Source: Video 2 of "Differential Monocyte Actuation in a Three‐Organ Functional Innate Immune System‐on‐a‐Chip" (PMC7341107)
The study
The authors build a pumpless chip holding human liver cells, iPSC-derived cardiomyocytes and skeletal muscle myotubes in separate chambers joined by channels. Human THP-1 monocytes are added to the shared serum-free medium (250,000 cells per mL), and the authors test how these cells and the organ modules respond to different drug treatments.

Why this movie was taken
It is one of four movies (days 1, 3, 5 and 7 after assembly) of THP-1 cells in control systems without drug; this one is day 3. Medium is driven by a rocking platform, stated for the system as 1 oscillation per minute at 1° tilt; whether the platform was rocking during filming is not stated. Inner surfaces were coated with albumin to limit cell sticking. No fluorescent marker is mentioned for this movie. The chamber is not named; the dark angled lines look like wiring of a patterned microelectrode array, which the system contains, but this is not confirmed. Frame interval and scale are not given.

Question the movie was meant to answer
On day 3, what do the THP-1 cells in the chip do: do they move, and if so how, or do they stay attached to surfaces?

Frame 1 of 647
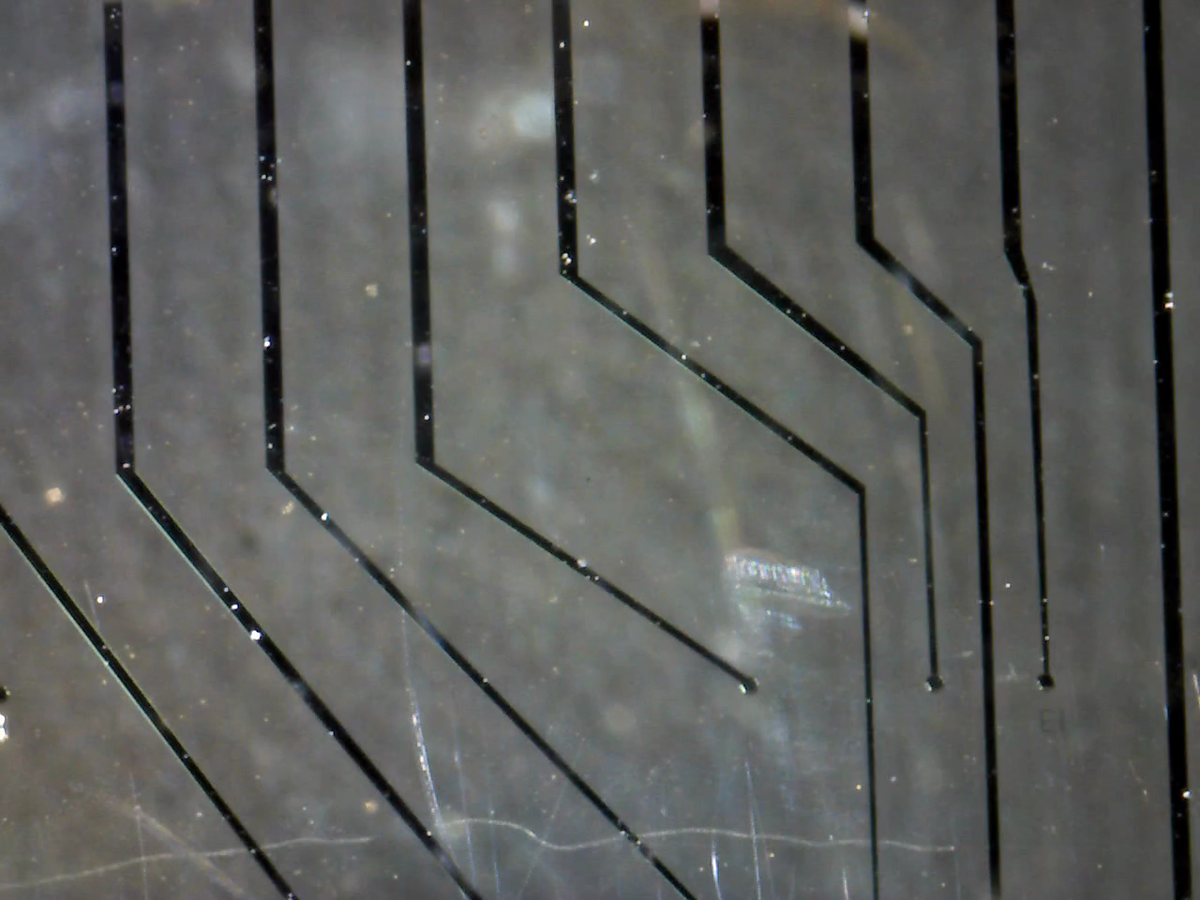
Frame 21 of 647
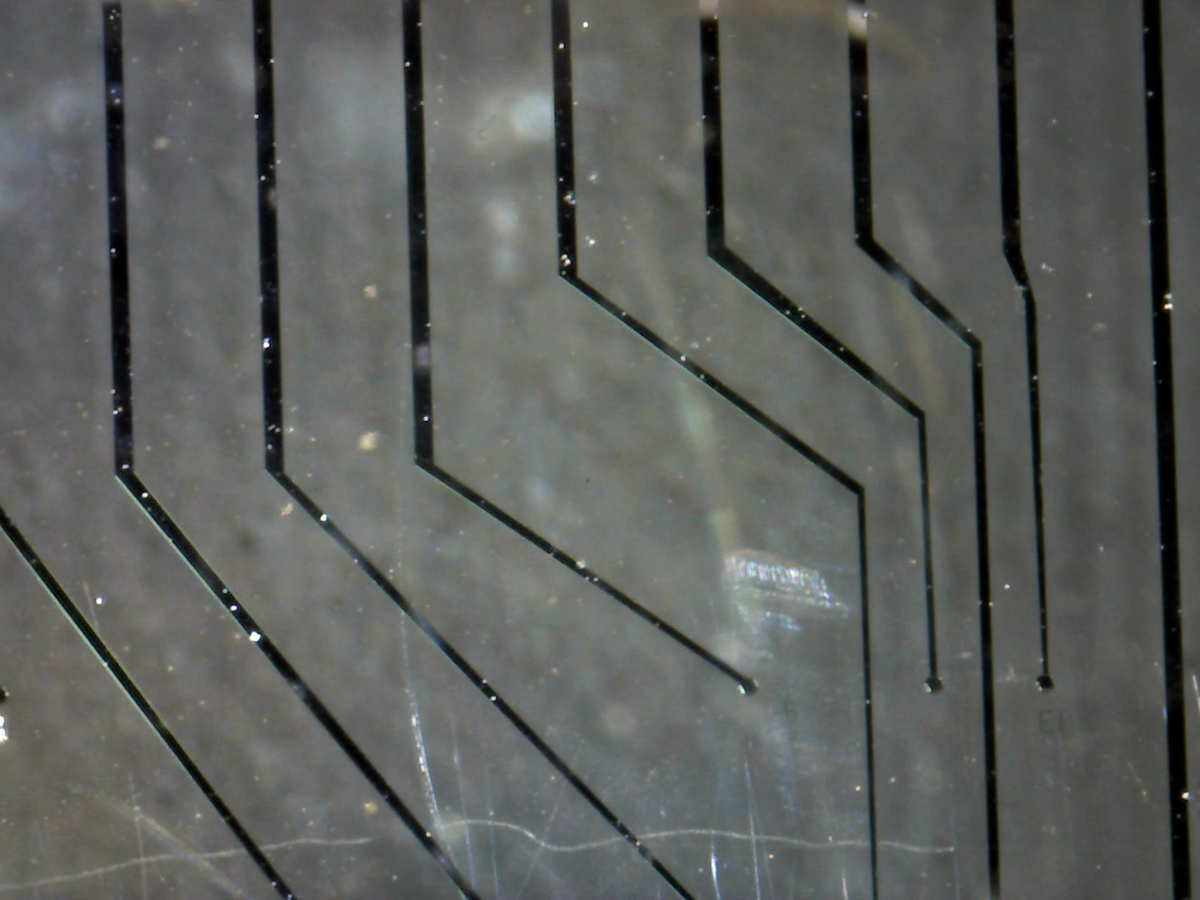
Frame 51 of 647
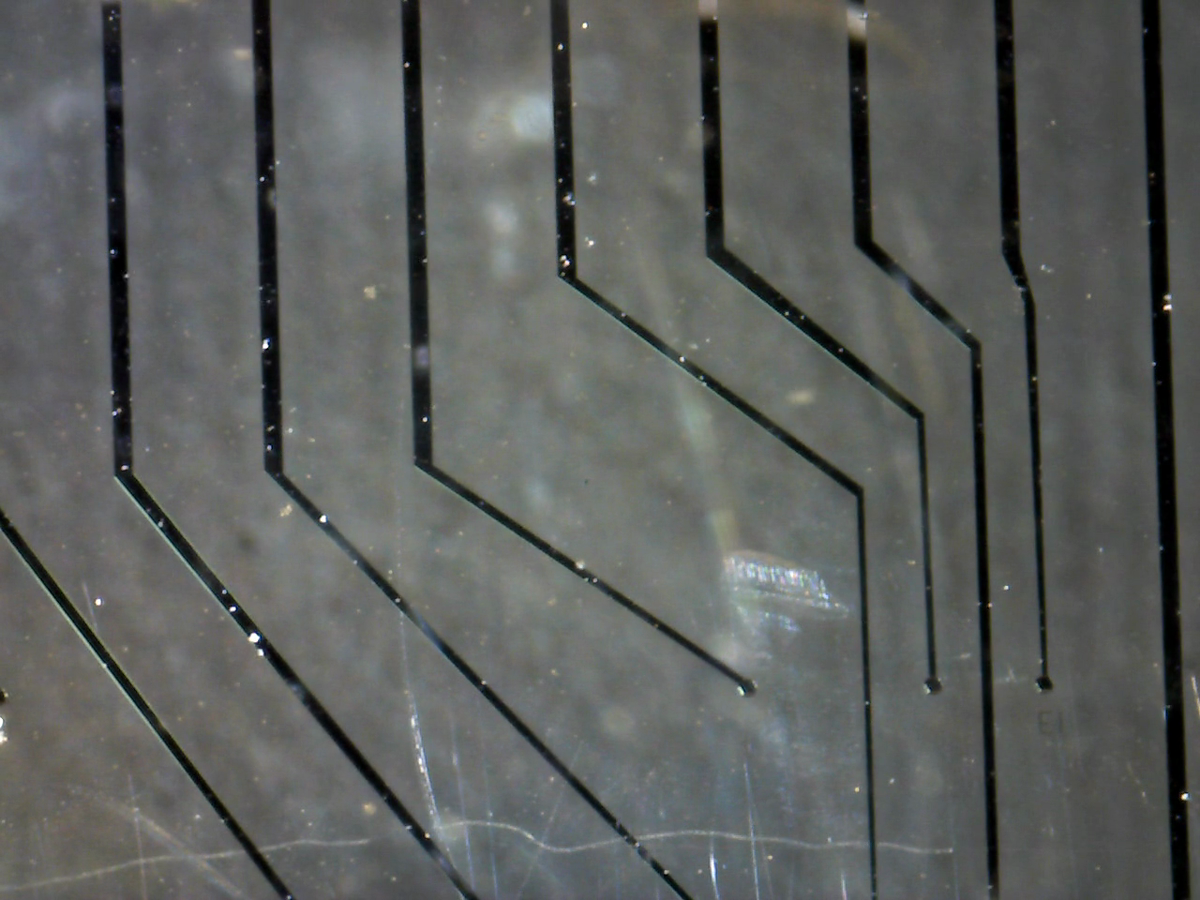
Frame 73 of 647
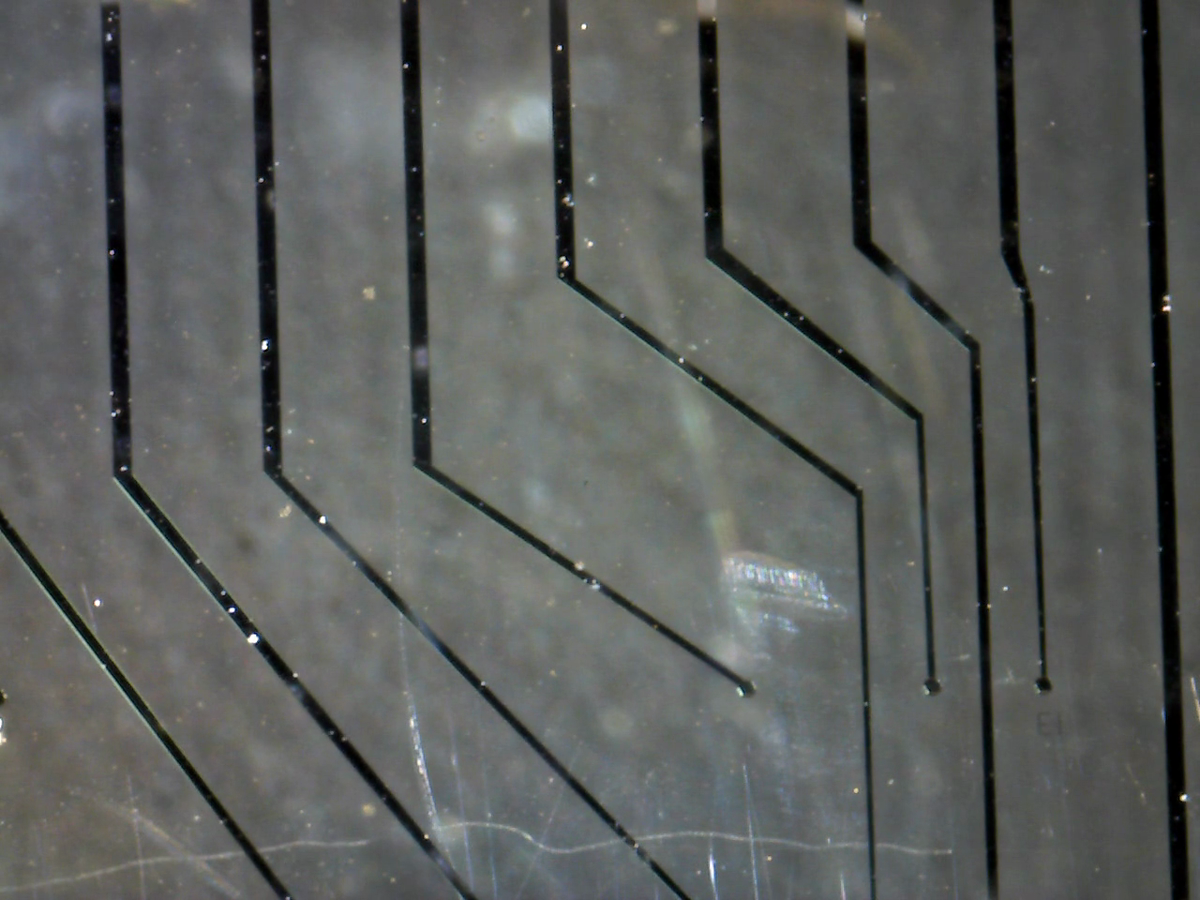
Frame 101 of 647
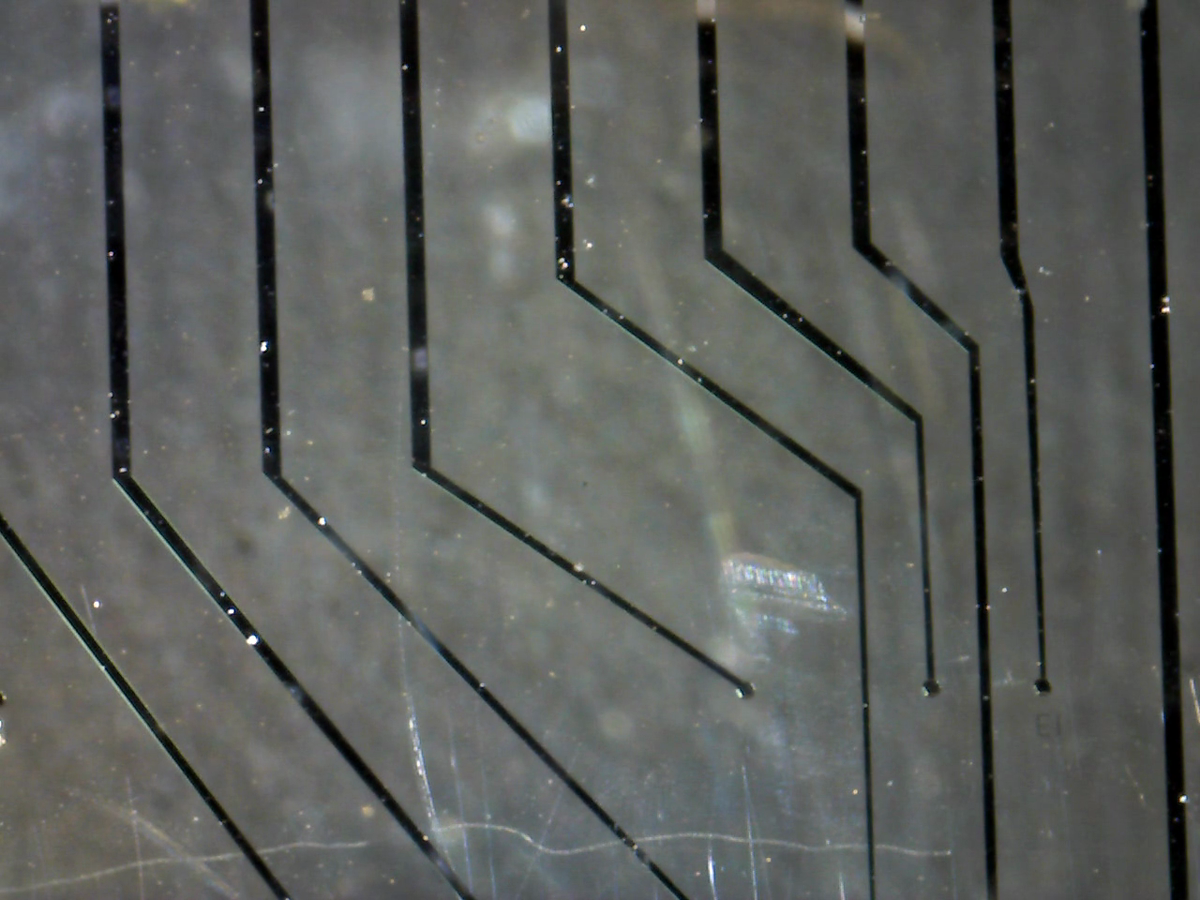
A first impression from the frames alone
The same few aggregates appear to retrace their own paths, so passages overcount them. Seen in the sampled frames: the central clump of 1-56 is matched by the central clump of 370-443 on almost the same line, and again by the clump of 571-611. Two upper clumps seen at 19-73 are matched on return at 370-407 and again near 610-611. The fourth clump goes out along the upper edge at 111-148 and comes back on nearly the same curve at 259-321. For each pair, the frames at which the clump passes one place outward and back average about 214-222, close to the first turn. The second return gives about 500-505. Notes 14 and 16 suspected shared identity for the last pass only; the pattern suggests the first arrivals were already these clumps. Inference: low-inertia flow is nearly reversible, so monocyte clumps would be shuttled rather than circulated. That could limit immune-cell exchange between organ modules and keep cells in one local environment. The fourth clump should re-enter only after the movie ends, and indeed it is not seen again.

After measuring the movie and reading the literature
Drifting cell clumps shuttle back and forth
In the day-3 movie of a rocked organ chip, four clumps (probably immune cells) appear to account for eleven passages through the view, carried out and back along almost, but not exactly, the same paths.

Two things come first. No test here measures mixing between organ modules, and each clump leaves the view between passes, so its identity is inferred.

Within those limits the first reader's pattern holds. After correcting image shift and removing the fixed background, moving spots trace arcs mirrored in time. Comparing every frame with every other gives two reflection times, frames 217 and 505. Four clumps account for 11 passages; out-and-back midpoints are 213-221 and 499-505, and areas and lanes are kept. Crops agree. A census not told which clumps to expect found mirrored partners for 10 of 13 tracks at the first turn and 8 of 9 at the second, against 2 of 66 at wrong times. Four tracks failed; two are clump B just under the cut. Small spots mirror well above chance, 41% against about 2%, but most detections are unmatched and the share falls to 17% further from the turn.

Retracing is inexact. Lanes move sideways by up to 12 px a pass, and clumps return after 561 to 584 frames depending on lane.

Day 1 repeats the pattern unevenly: 5 of 6 tracks match at one turn, only 4 of 12 at the other. Days 5 and 7 are too short. There is no one-way-flow control.

The likely cause is ordinary. The image shifts sinusoidally with a period of about 581 frames, probably the rocking platform. The flow turns shortly after each extreme. Slow viscous flow driven to and fro is expected to return passive particles (PMC4496066). The file is not simply played backwards. Nothing requires active cell movement.

The wider inference, that cells are held in one local environment, is untested. The excursion is roughly two to four view widths. The paper gives electrodes of both 200 and 100 micrometres; the latter, with 1000 micrometre spacing, fits day 1 and makes the excursion at most about 15-24 mm if day 3 is no less magnified. Without this chip's chamber lengths, crossing between modules cannot be judged.

The paper describes sinusoidal rocking between two reservoirs and calls the movies free recirculation. Figures 1, 2 and 4 and the supplement's first page show no trajectories. Figure 4 shows round-cell clusters in undosed systems with THP-1 cells, so the clumps are plausibly THP-1, unproven. PMC13603167 already says unvalved rocked devices do not recirculate. What is left is a measured example and a counting caution: in this movie, passages are not separate clumps.

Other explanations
1. Different clumps of similar size follow the same lanes (about 8%). Against: 4 clumps keep lane, timing and size over 11 passages and census hits are 18 of 22 against 2 of 66 at wrong axes. For: all leave the view between passes; 4 of 22 tracks fail.

2. Ping-pong or spliced file (under 1%). Against: mirrored frames differ by 2-7 grey levels, increasingly away from the axis; the image shift is symmetric about other frames; lanes do not retrace exactly.

3. Residual image shift read as motion (under 1%). Against: it is a few pixels and out of phase; clumps travel over 1000 px.

4. One-way circulation with laps (under 1%). Against: direction reverses; particles turn within view.

5. Active migration (under 1%). Against: all sizes turn together, at up to about 25 px/frame.

6. Clumps are debris or detached tissue rather than THP-1 (perhaps 30%). Figure 4c shows round-cell clusters on the electrode array in undosed THP-1 systems and few loose cells without THP-1, favouring THP-1, but nothing in the movie identifies them.

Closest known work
Nearest: PMC13603167 (opened): unvalved rocker devices give bidirectional flow, small portions of medium can stay trapped mid-network, and traditional rocking systems are listed as having no recirculating capability. Same principle and concern. Left as new: only the tracks of 4 clumps over 11 passages in this chip, with their small drift.

PMC12942775 (opened): rocking multi-organ chip with back-and-forth dye, read as supporting exchange. Same transport; dye, opposite emphasis.

PMC4496066 (opened): Taylor/Heller unmixing, reversible creeping flow. Same physics; no chip or immune cells.

PMC4738272 (opened): predecessor rocker chip with two reservoirs and chamber sizes; no particle retracing in the passages read.

PMC11973944 (opened): monocytes in gravity-driven flow made unidirectional. Same aim, different flow.

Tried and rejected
Fixed-lag similarity: weak (0.10 at 568 frames), as lanes have different cycle times. Displacement matching in day 1: ambiguous at long range, so no day-1 drift is claimed; day-3 bands agree near the turns. Large-detection mirror in day 1 about 333: peak 15%, null maximum 14%, not counted; the track census there gave 4 of 12. One wrong axis in day 3 (177) gave 2 of 7. Small mirror peaks in days 5 and 7 taken as noise. My first scale, from 200 um electrodes, is withdrawn: the Methods also state 100 um electrodes 1000 um apart, which fits the disc-to-spacing ratio. Chamber identity could not be fixed.

